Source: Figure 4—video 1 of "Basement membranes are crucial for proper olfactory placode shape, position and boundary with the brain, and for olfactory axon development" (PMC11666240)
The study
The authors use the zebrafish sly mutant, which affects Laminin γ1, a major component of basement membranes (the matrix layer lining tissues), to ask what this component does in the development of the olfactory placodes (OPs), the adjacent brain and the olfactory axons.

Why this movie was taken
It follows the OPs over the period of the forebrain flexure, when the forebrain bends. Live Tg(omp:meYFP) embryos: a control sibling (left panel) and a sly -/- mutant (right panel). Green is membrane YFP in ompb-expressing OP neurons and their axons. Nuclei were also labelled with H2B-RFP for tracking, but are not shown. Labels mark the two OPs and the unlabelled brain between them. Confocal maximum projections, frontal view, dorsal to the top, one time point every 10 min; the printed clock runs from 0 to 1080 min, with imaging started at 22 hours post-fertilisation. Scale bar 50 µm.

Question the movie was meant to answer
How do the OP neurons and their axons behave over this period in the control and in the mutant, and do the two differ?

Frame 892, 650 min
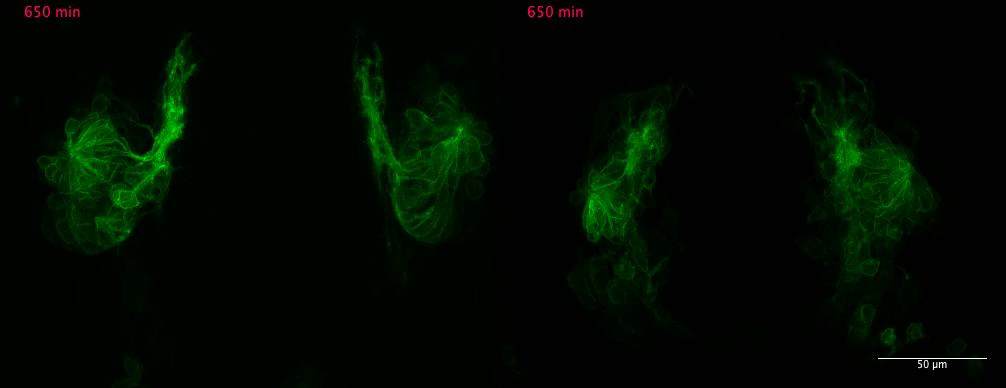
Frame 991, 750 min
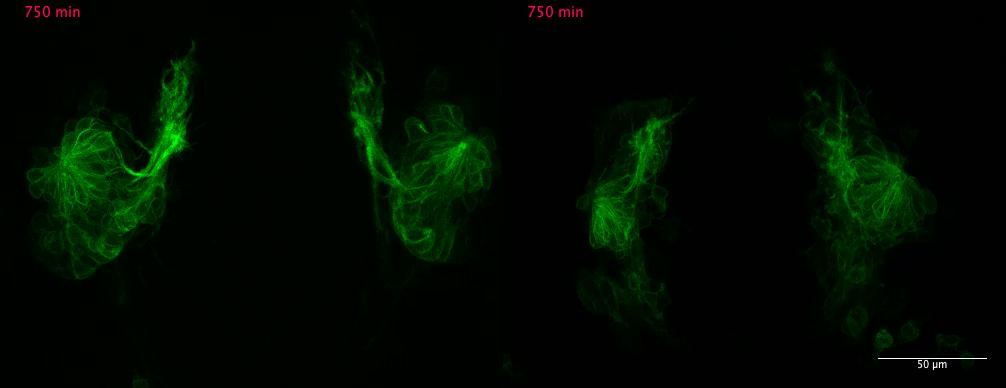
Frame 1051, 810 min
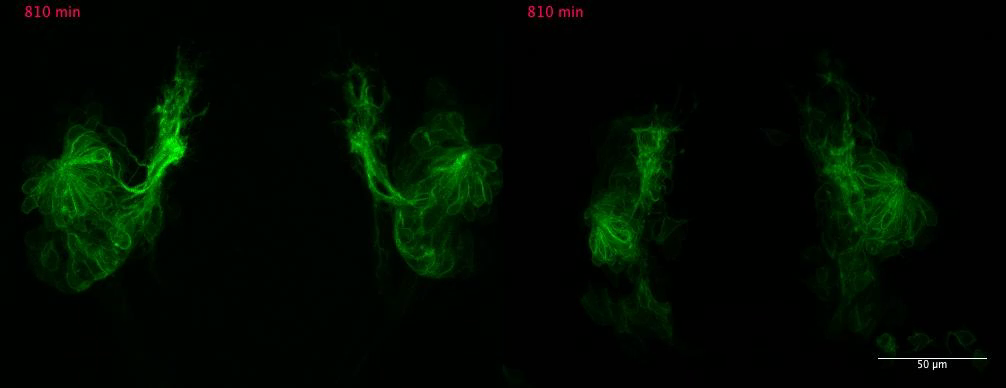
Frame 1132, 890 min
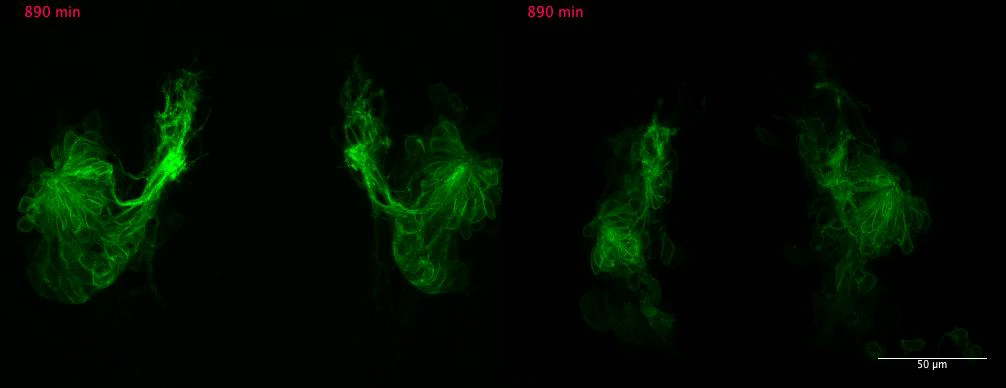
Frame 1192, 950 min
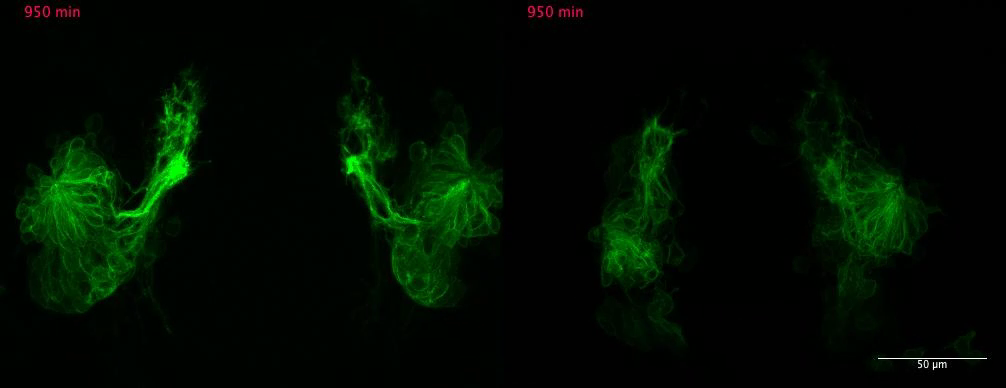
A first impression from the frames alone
Control embryo also has ventrally directed YFP strands, opposite to the dorsal axon bundle. Seen: around 550 min one control placode shows a thin process descending along its brain-facing edge, with a small brighter tip. A faint descending line remains there at 590-830 min. The other control placode has a similarly faint line ventral to it from about 690 to 1010 min. The notes treated the mutant's ventral thread as lost shared direction, but the control may make ventral processes too. Inference: these could be a minor omp-positive projection, exploratory axons later pruned, or edges of weakly expressing flat non-neuronal cells, since faint broad shapes lie ventral to the control placode earlier. If they are axons, the mutant defect is partly failed selection of the dorsal route rather than purely abnormal direction.

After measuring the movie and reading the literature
Normal embryos also grow downward nose axons
In the one normal zebrafish embryo filmed, both developing noses (2 of 2) sent out thin axon-like fibres downward, away from the main upward bundle; the paper already counts such fibres in most normal embryos from 28 hours on.

The first reader saw faint strands running ventrally from the control olfactory placodes, opposite to the dorsal axon bundle, and asked whether the mutant's ventral threads are truly abnormal. The strands are there in 2 of 2 control placodes of the single control embryo. What cannot be tested from this movie comes first: a maximum projection gives no depth, no soma and no marker, so calling them axons is inference.

On the right, nothing is present at 490-520 min; spikes appear on the neck at 530-540 min, and at 550 min a process about 1 µm wide runs down the brain-facing edge to a bright, spiky tip. The tip forks, bends and descends, and a second strand later follows the route. On the left, a branched strand is definite from about 820 min; the earlier 'line' there is a blurred object over a dim flat cell, so the reader's flat-cell caution holds for that part. A ridge count moving with the placode rises at onset on the right (0.31-0.38 of rows before, 0.78-1.00 at 560-790 min). It also speaks against part of my first reading: by 1080 min the right value (0.25) is no better than the control window (0.38), so persistence is supported only on the left, and the control window is not clean late in the movie.

Axons or axon-like neurites remain the best reading, because of the tip and the connection to the neck. Round cells above the left strand leave a migrating cell's process possible there.

The source paper already reports the phenomenon. Figure 6-figure supplement 1G scores at least one ventral projection in 27, 71, 88 and 81% of controls at 24, 28, 32 and 36 hpf, and 50, 73, 92 and 90% of mutants. From rebuilt counts I find no detectable difference at any stage, while the proper dorsal bundle differs strongly from 28 hpf on (15/16 against 1/10 at 36 hpf). A ventral projection is therefore not specific to the mutant. That supports the reader's doubt, not the proposed mechanism: failed selection of the dorsal route is untested, and the paper also describes stalling, dorsal exits and medial projections. The samples are small, so equality is not shown.

Three other movies gave no clear example and are not a fair test. One further control panel, Figure 5-figure supplement 3C, has a faint unmarked line in the right place.

What I did not find described is the live time course, identity and fate. Terminal-nerve neurites are a candidate; wandering olfactory axons are known later, in the bulb. With one embryo, this is a small addition to a reported result.

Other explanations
1. Edge of flat weakly labelled skin/mesenchymal cells, about 7%: such cells do lie below both placodes and explain the left patch before 800 min; they do not explain the neck-attached strand with a forking tip.
2. Process of a migrating cell, about 5% overall, about 15% for the left strand: round YFP+ cells lie just above it from about 780 min, and ectopic medial or ventral cells occur in some controls.
3. Overlap of separate depths in the projection, about 3%: not excludable, but would not give coherent growth.
Sub-question, identity: exploratory olfactory axons, stable minor tract or terminal-nerve-like neurites: cannot tell.

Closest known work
Nearest: PMC11666240 (source, opened): same line, control genotype, stage and trajectory, as counts in fixed embryos. Left over: the live time course in one embryo.
PMC8725463 (opened in passages): heterozygous/wild-type olfactory growth cones enter wrong territory and can retract; same idea, but inside the bulb, 30-48 hpf, TRPC2-class axons.
PMC8874799 (opened in passages): terminal-nerve GnRH3 neurites near the placode project dorsally and ventrally; a candidate identity, different reporter.
PMC3757539 (opened in passages): terminal-nerve GnRH3 neurons emerge at about 20 hpf; compatible timing only.
PMC5637265 (opened): keywords hit only the references; uninformative.
PMC5561127 (abstract only): earlier retrograde extension, a different event.

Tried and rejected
Tip tracking beyond 700 min and fixed-window intensity (late rise is the placode drifting in). Claim that strands persist to 1080 min on both sides: withdrawn after a check. Claim of several parallel followers: narrowed to about two on the right. Soma tracing: impossible in a projection. Counting ventral strands in the mutant panel: confounded by ectopic cells. Other movies as replication: not a fair test.

